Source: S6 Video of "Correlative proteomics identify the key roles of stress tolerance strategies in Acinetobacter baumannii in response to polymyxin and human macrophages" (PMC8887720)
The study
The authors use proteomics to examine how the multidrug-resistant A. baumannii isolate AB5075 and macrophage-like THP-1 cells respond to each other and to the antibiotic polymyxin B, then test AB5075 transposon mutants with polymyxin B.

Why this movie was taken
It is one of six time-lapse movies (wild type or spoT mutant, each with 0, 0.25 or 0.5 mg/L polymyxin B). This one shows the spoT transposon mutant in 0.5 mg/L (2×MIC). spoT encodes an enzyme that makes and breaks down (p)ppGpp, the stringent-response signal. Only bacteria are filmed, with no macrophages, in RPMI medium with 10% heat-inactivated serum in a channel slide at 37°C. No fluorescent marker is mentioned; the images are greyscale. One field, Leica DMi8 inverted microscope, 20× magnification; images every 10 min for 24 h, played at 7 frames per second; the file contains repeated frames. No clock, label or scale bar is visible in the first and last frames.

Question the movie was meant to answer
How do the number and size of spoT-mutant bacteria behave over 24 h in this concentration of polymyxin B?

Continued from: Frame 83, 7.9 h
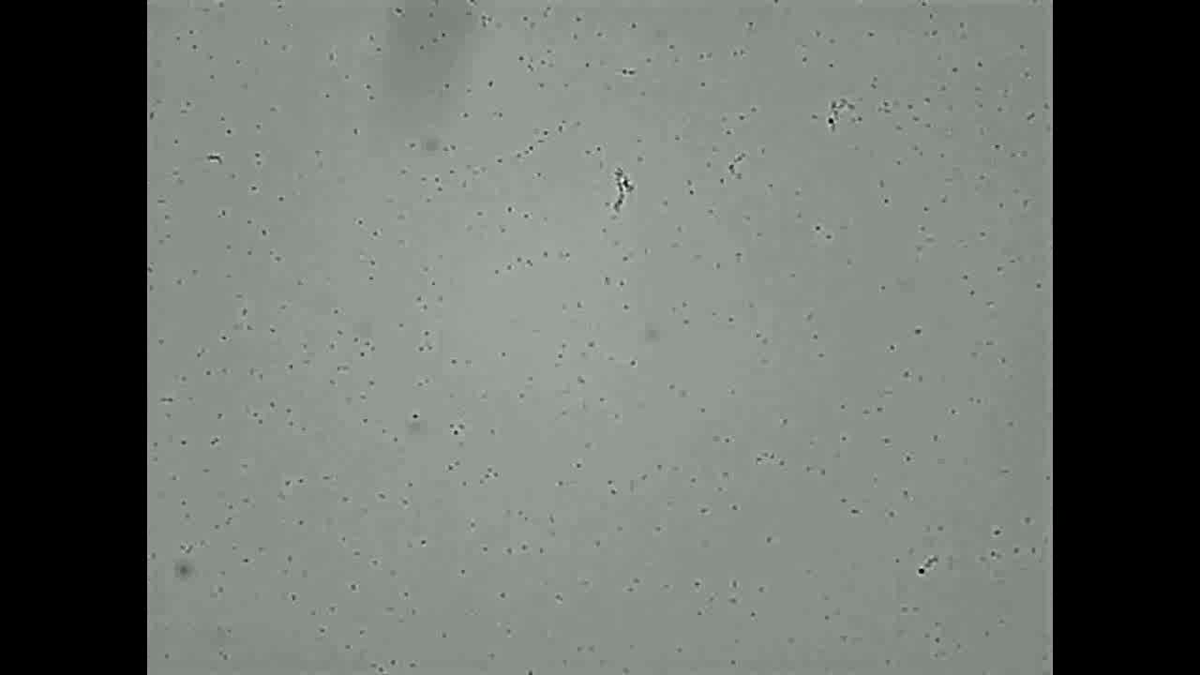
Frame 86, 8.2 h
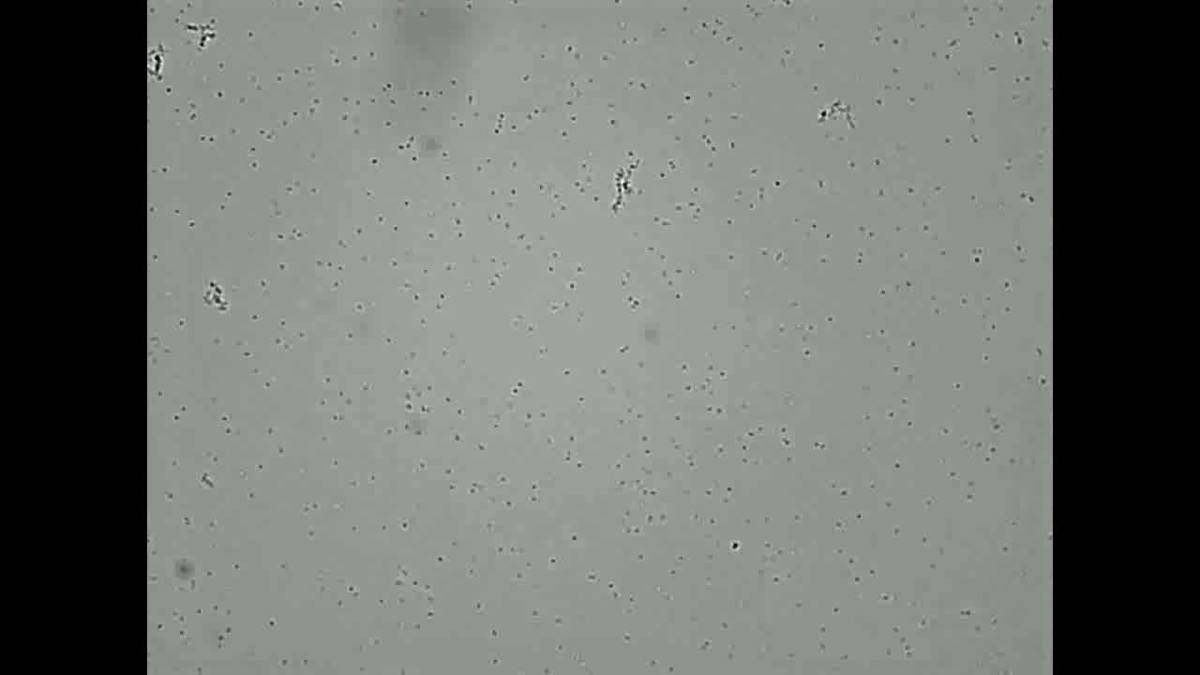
The spoT mutants' attached clusters behave as flexible, loosely joined groups of cells, not rigid microcolonies. The chain cluster leans over at 8.1 h and is nearly upright again by 8.2 h without leaving its site, so a few contacts probably hold it while the flow varies. The mass captured at 7.9 h stays on but now looks more open and beaded, with its upper end reaching slightly farther, through rearrangement or a few more captured cells. The second fixed clump also changes shape: its dark body shifts and a row of cells now trails from the opposite side.

Three branched aggregates now lie far from these anchored groups. One may be the aggregate seen nearby at 8.1 h, carried along by flow. Their arrival suggests that clumping is happening elsewhere in the channel too, but cannot say whether it began by sticking or by incomplete separation after division.

Free cells remain compact and similar in number, so there is still no clear net growth.

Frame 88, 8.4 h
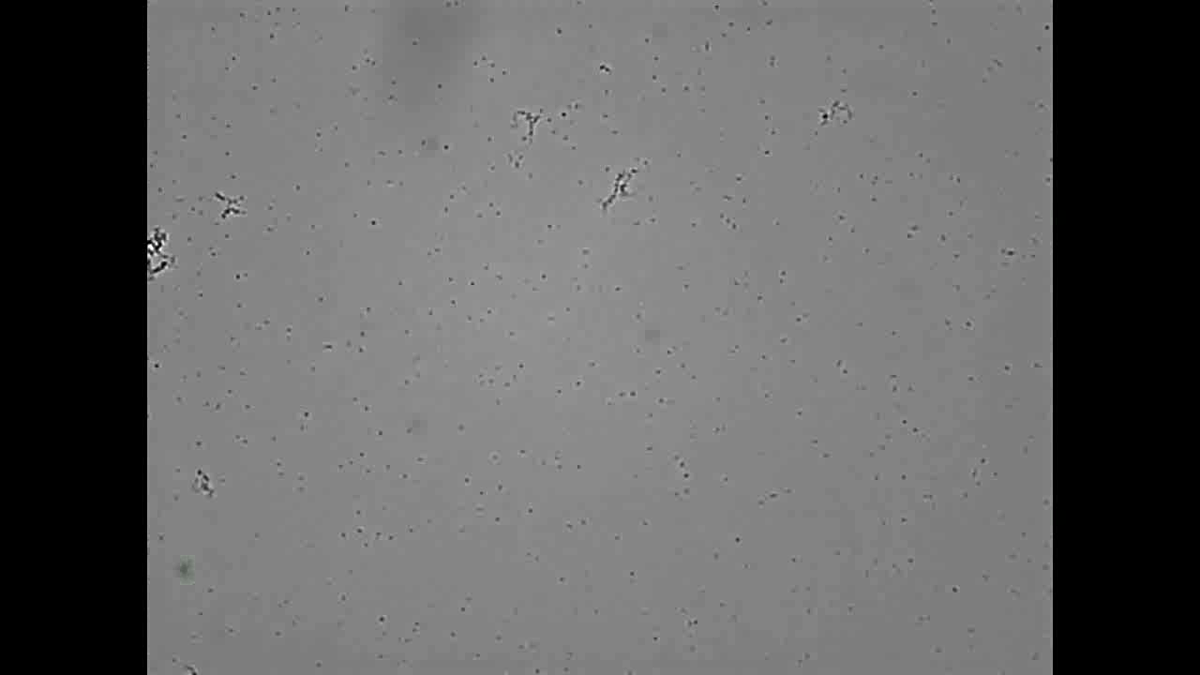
The spoT mutants' free aggregates are being carried together by liquid flow. Four groups far from the anchored clusters at 8.2 h each have a plausible match at 8.4 h, displaced by nearly the same distance in nearly the same direction while their branches turn or flex. Such shared movement points to passive transport rather than motility. The group at the field's edge looks larger, probably because more of it is now in view, so it does not show growth.

Another branched aggregate has arrived near the chain cluster, probably on this flow, though its source is out of view. The chain cluster stays in place but leans again, its lower end swinging more than its upper part. The second fixed clump keeps its dark body while its trailing row curls inward. Both attachments therefore hold while loosely joined cells bend.

Free cells remain compact, without filaments, and are no more numerous, perhaps fewer. Drift and poorer contrast prevent reading that as death, so net growth remains unproven.

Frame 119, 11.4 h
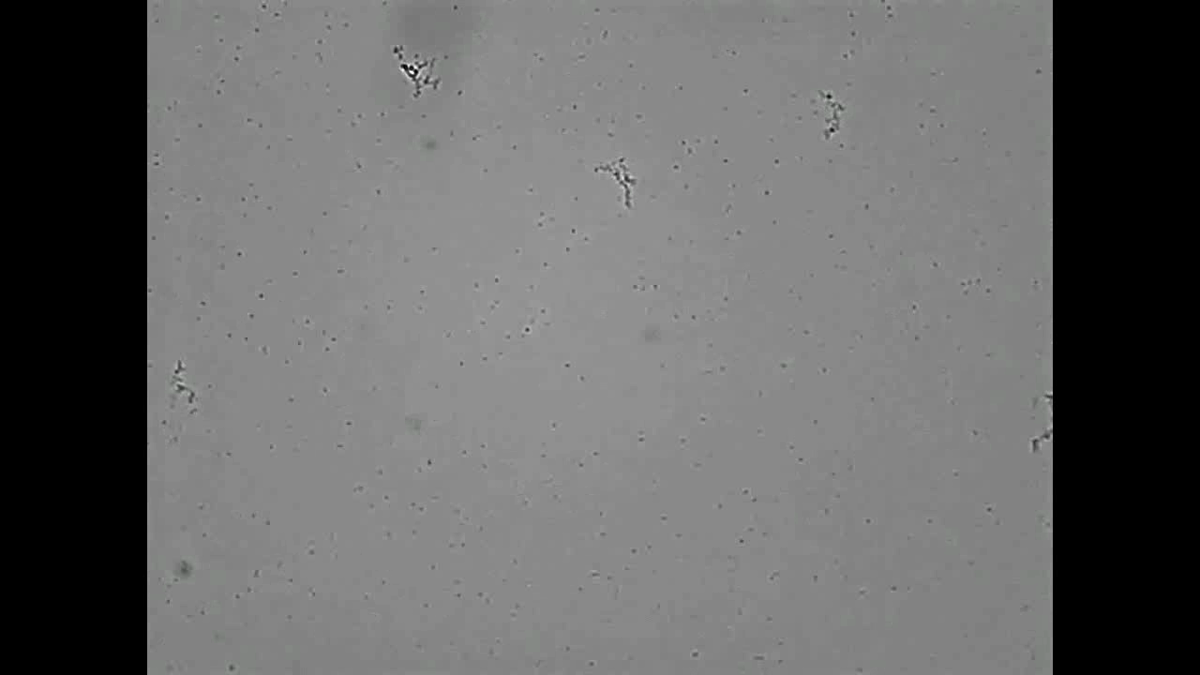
Both anchored clusters of spoT mutants enlarge early in this interval, again by capture. Between 8.9 and 9.1 h the second clump gains a row of cells ending in a second dark body, and between 8.8 and 9.1 h the chain cluster gains a beaded branch at its upper end. Both additions come too suddenly for division and last to 11.4 h. After 9.1 h neither cluster adds anything obvious for over two hours, so their cells are probably arrested or dead, unless they shed daughters.

Both clusters also bend. The chain cluster's lower end becomes steadily more upright and crosses to the opposite side between about 10.7 and 11.4 h, while the second clump comes to hang more upright. Altered flow around a few flexible contacts probably explains both.

Free cells stay compact at roughly 550 in the field to about 10.5 h. At similar cell contrast that is about a quarter fewer than at 4 to 7 h, so the earlier rise has partly reversed, through slow loss, capture, or fewer cells drifting in. They look sparser still by 11.4 h, but contrast falls too, so that further drop may not be real. Stasis, killing without lysis, and slow division offset by losses all remain possible.

Free aggregates are scarce from 9.4 to 9.9 h, then three new ones are present by 11.4 h, so they probably arrived from elsewhere in the channel.

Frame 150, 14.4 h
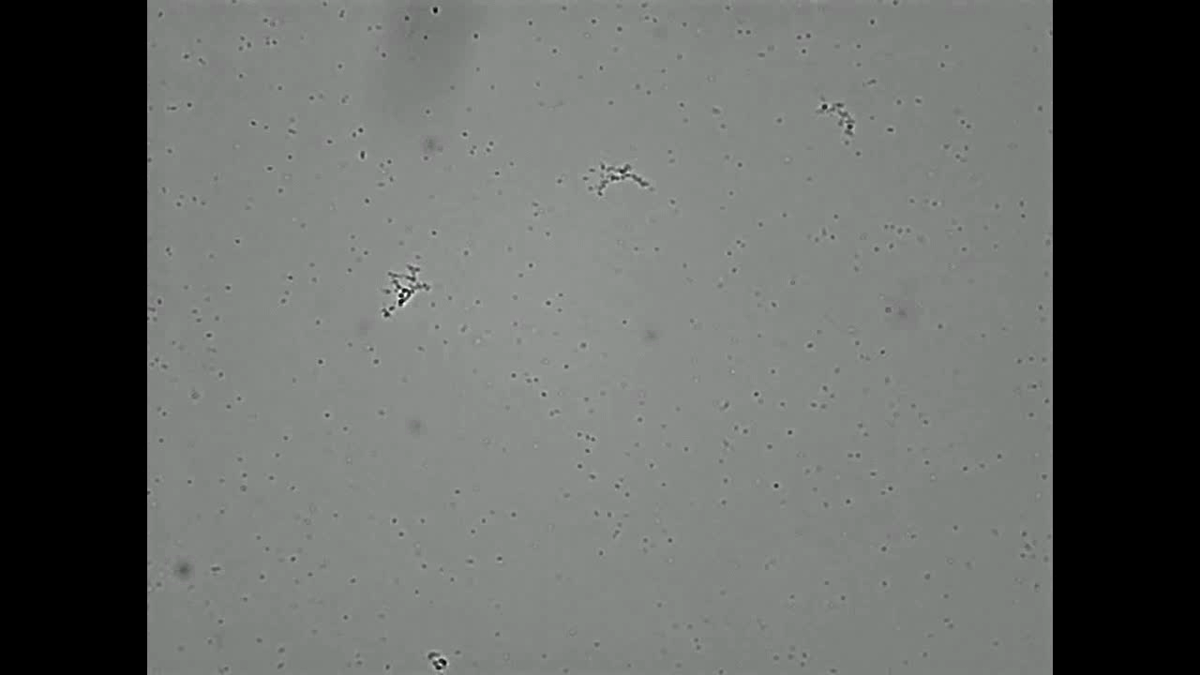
A third aggregate of spoT mutants probably anchors itself during this interval. It drifts past the two fixed clusters, turning as it goes, slows sharply by 13.0 h, and from about 13.5 h keeps its place and orientation. A smaller clump nearby keeps drifting in the same direction and overtakes it, so the flow had not simply stopped. A few of its cells probably touched the floor and dragged before holding. This could be adhesion by pili or matrix, or passive sticking of dead cells through serum protein or debris. The two edge aggregates are carried out of view.

Both older clusters stay attached and swing largely in step, hanging down around 13.5 to 13.9 h and slanting or spreading again by 14.4 h, which supports shared flow bending them. Neither clearly enlarges, so arrest or death remains likely, unless daughters are shed.

Free cells are compact, without filaments, and at least as numerous as at 11.4 h, so the sparseness then was not lasting loss. There is still no sustained growth.

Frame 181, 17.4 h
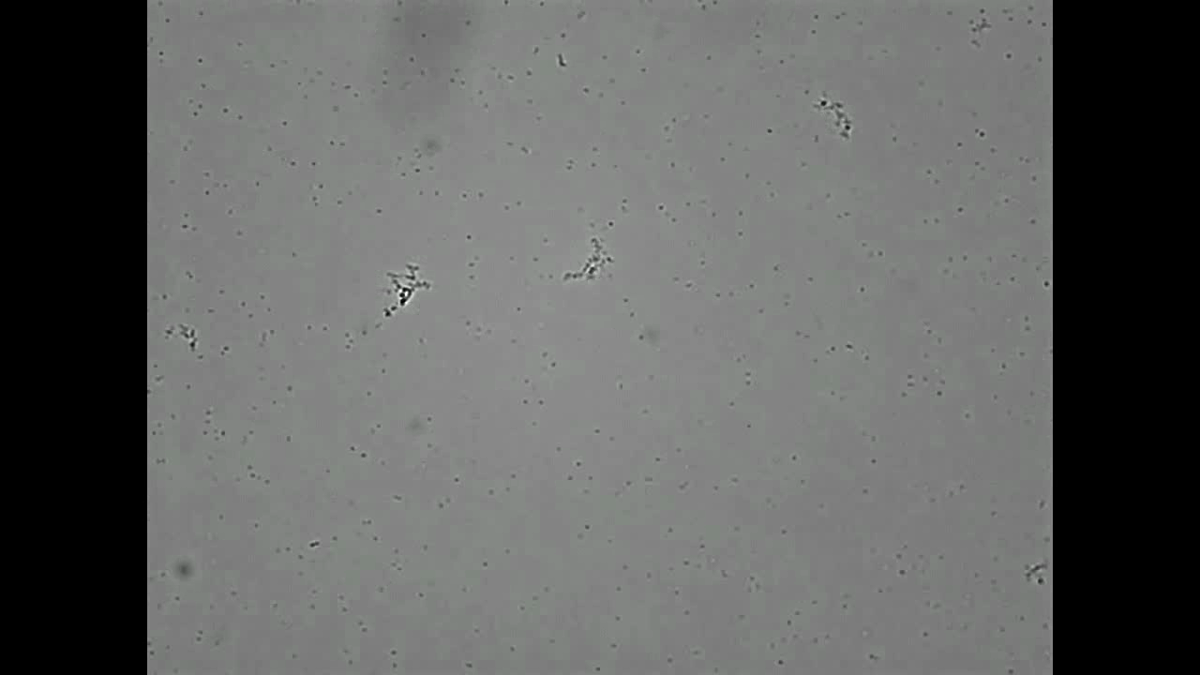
One of the two older anchored clusters of spoT mutants, the one nearer the newest arrival, probably loses its grip and catches again farther along the floor. It shifts by about its own length between 14.4 and 14.9 h, then settles and holds from about 15.4 h, still bending. It moved the same way as the flow that carries a free aggregate along the field's edge in successive steps from 15.9 to 17.4 h, but less far in a comparable time. Drag probably peeled off weak contacts before others stuck, so even long-lasting attachment is reversible.

The other older cluster pivots to hang down around 15.4 to 15.9 h, then slants again, while the newest keeps its place and shape. None of the three enlarges lastingly over three hours, strengthening the case for arrest or death, unless daughters are shed.

Free cells remain compact, without filaments, and similar in number to 14.4 h, so there is still no sustained growth or mass lysis.

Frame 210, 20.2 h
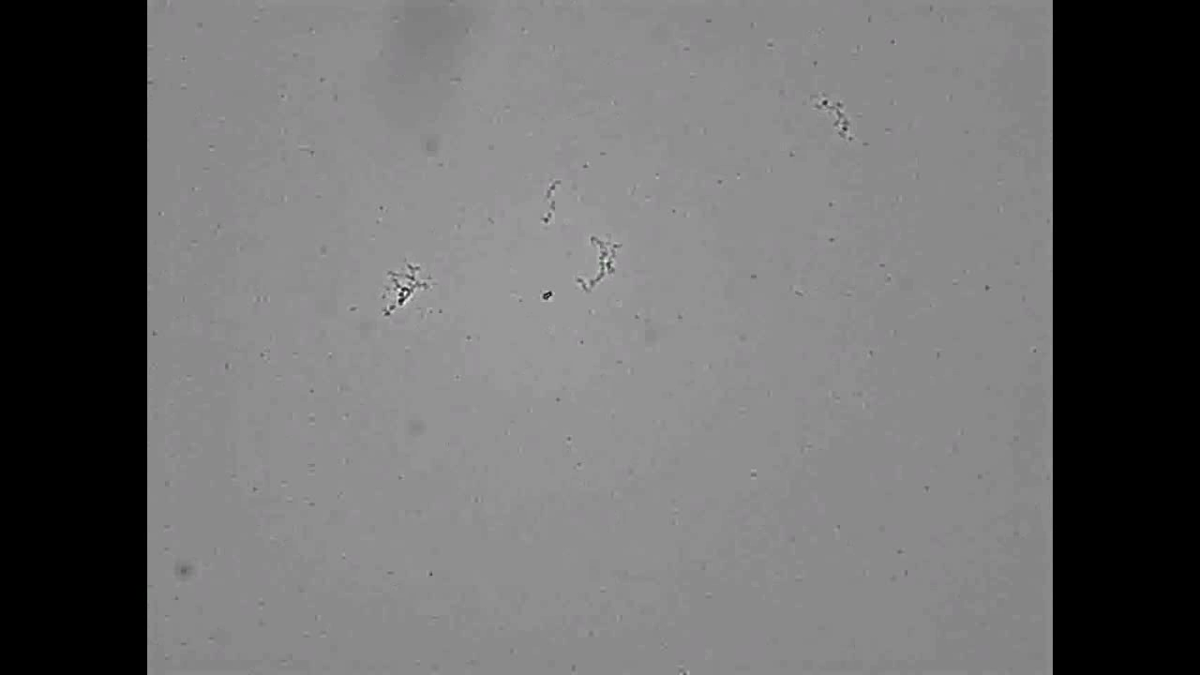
The spoT mutants' central anchored cluster catches another small group, so capture continues late in the film. A few cells lying just beside it at 18.1 h are joined to its lower tip by 18.3 h and stay there as a hook, too suddenly for division. The other two clusters keep their sites and gain nothing obvious. All three remain clearly beaded while bending, which argues against wholesale disintegration, though dead cells could hold together this way too.

Free cells become harder to find, but the movie does not show whether they lyse. They are numerous and compact to about 18.4 h, much sparser and fainter from 19.3 to 19.7 h, clearer again by about 20.0 h, then mostly faint specks at 20.2 h. Contrast and image detail fall and return in step with these changes, and regrowth could not restore the cells so fast, so much of the apparent loss is poor visibility.

Two free aggregates at opposite edges travel the same way in similar steps from 18.4 to 19.3 h, and a small chain drifts down toward the central cluster from 19.7 to 20.2 h. Passive flow therefore persists. A fine thread several cell lengths long lies against that cluster at 19.9 h and free beside it at 20.0 h; it could be an elongated cell, a chain or debris.

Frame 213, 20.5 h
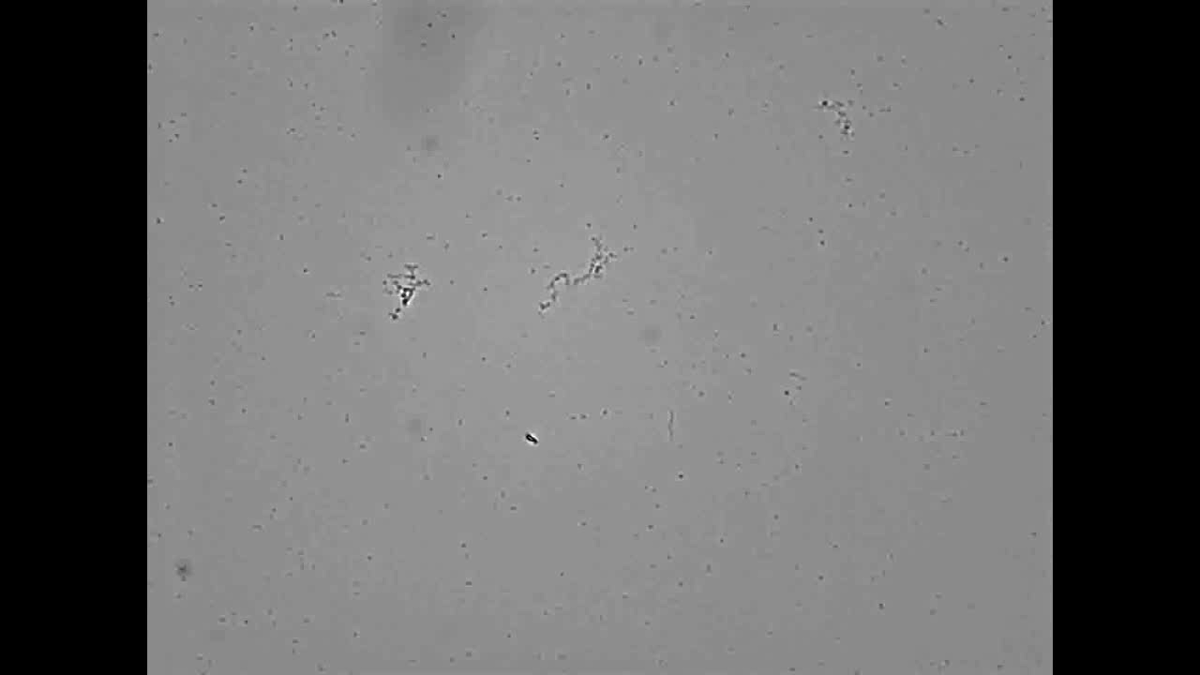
The spoT mutants' central anchored cluster lengthens by capturing a whole chain of cells. The small chain free above it at 20.2 h lies against its upper end by 20.3 h, closing the two into an open ring. By 20.5 h the ring has opened and the chain trails from the cluster's lower end, so the first contact probably slipped while another held. The added length came far too fast for division and does not show living cells. The other two clusters keep their sites, one bending slightly.

Free cells are numerous again by 20.3 h, too quickly for regrowth, so the fading I described at 20.2 h was mostly poor visibility, not lysis. There is still no evidence of net growth.

A dark body and a fine thread drift in the same direction as the flow. The thread, several cell lengths long, turns as it travels; it could be a filamentous cell, an unresolved chain or debris, so rare filamentation cannot be excluded.

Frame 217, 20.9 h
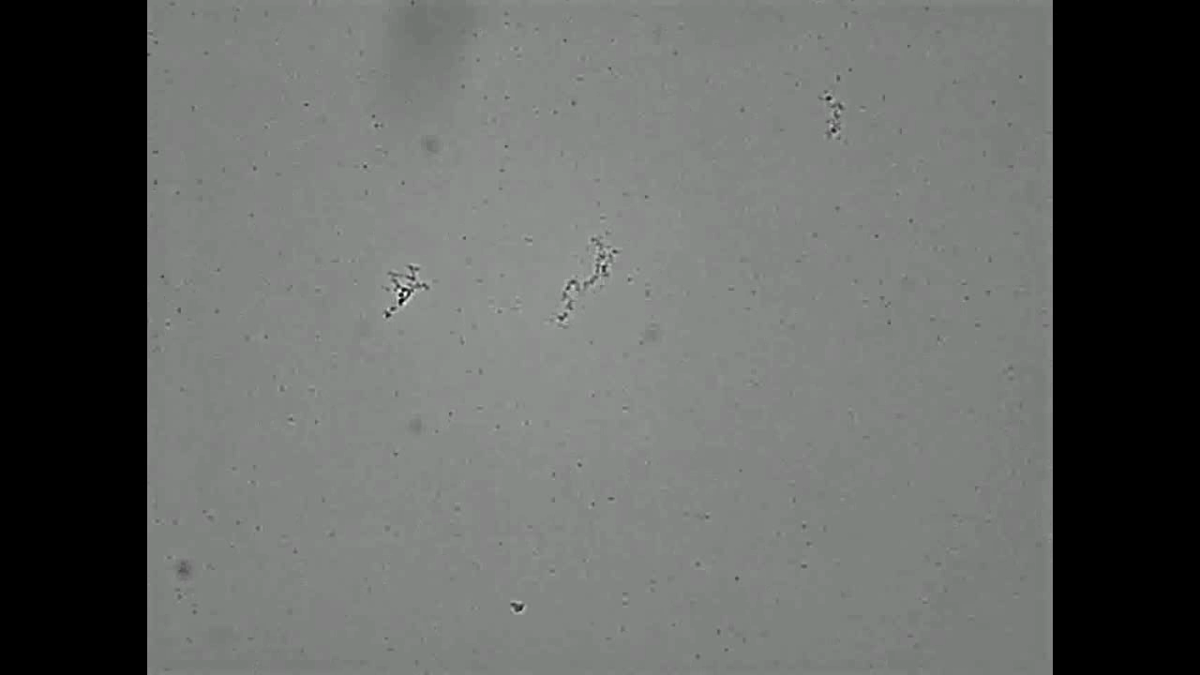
The central cluster of spoT mutants keeps the chain it captured: the chain swings down to hang more steeply by 20.7 h and holds to 20.9 h, so the new contacts withstand the flow for now. The cluster near the field's edge also draws its side branch into a more upright row, while the third barely bends. All three keep their sites and none clearly adds cells, so arrest or death remains likely, unless daughters are shed.

A dark body drifts on past them. A short, straight, unbeaded rod with a cell near one end at 20.7 h has a plausible match at 20.5 h, displaced about as far as the dark body in the same direction; by 20.9 h it can no longer be made out. At several cell lengths it could be an elongated cell, but debris is as likely. The fine thread also drifts on, more slowly, and looks short at 20.7 h, probably because it turns.

Free cells are numerous and compact at 20.7 h but sparse and faint by 20.9 h. Detail falls too and earlier dips recovered, so this is not evidence of lysis.

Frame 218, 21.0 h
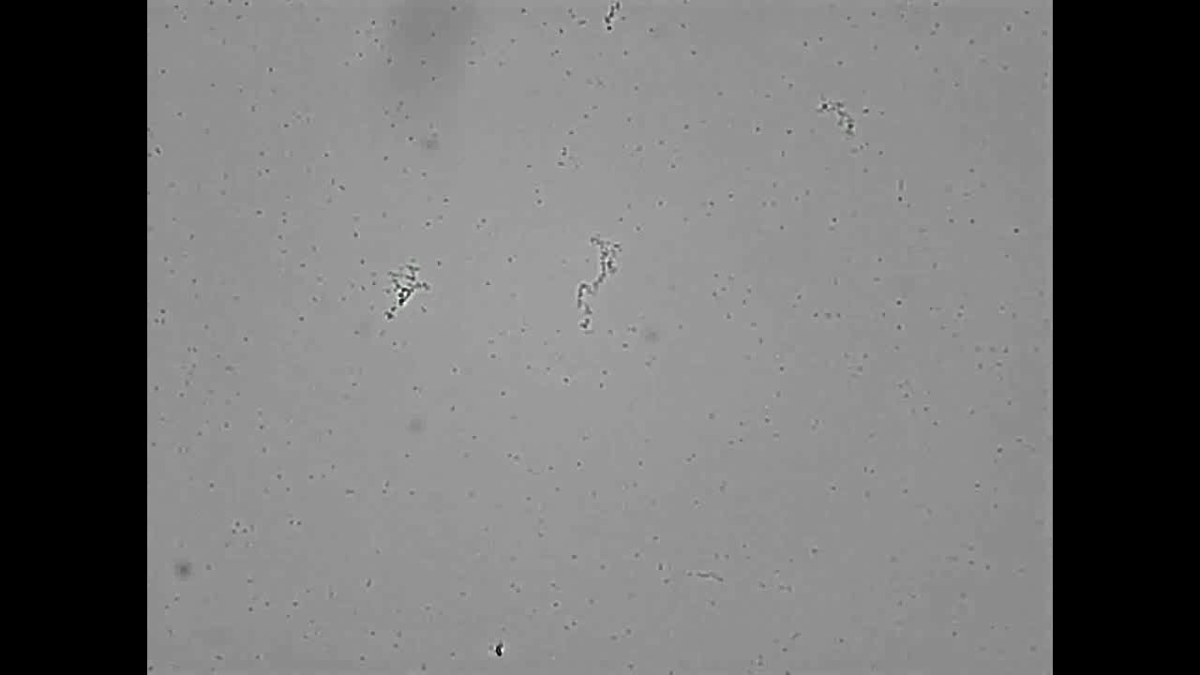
The spoT mutants' free population has not collapsed: compact single cells are again plentiful throughout the field by 21.0 h. Regrowth could not restore them within about ten minutes, and image detail returns in the same step, so the sparseness at 20.9 h was mainly poor visibility. That weakens the case for late mass lysis, but intact outlines still cannot separate arrested cells from dead ones, and there is no evidence of net growth.

The central cluster keeps its captured chain, which swings to hang still more steeply while the upper part stays put. The cluster near the field's edge slants again, so its upright row was reversible bending. The third hardly moves, and none clearly gains cells.

The dark body drifts on and a small aggregate enters at the upstream edge, fitting continued flow. A thin, wavy row several cell lengths long lies where the thread seen at 20.5 h should have drifted at its steady pace, so it is probably the same object, now bent. It is flexible and has not clearly lengthened, which fits a chain, a filamentous cell or a fibre of debris equally well.

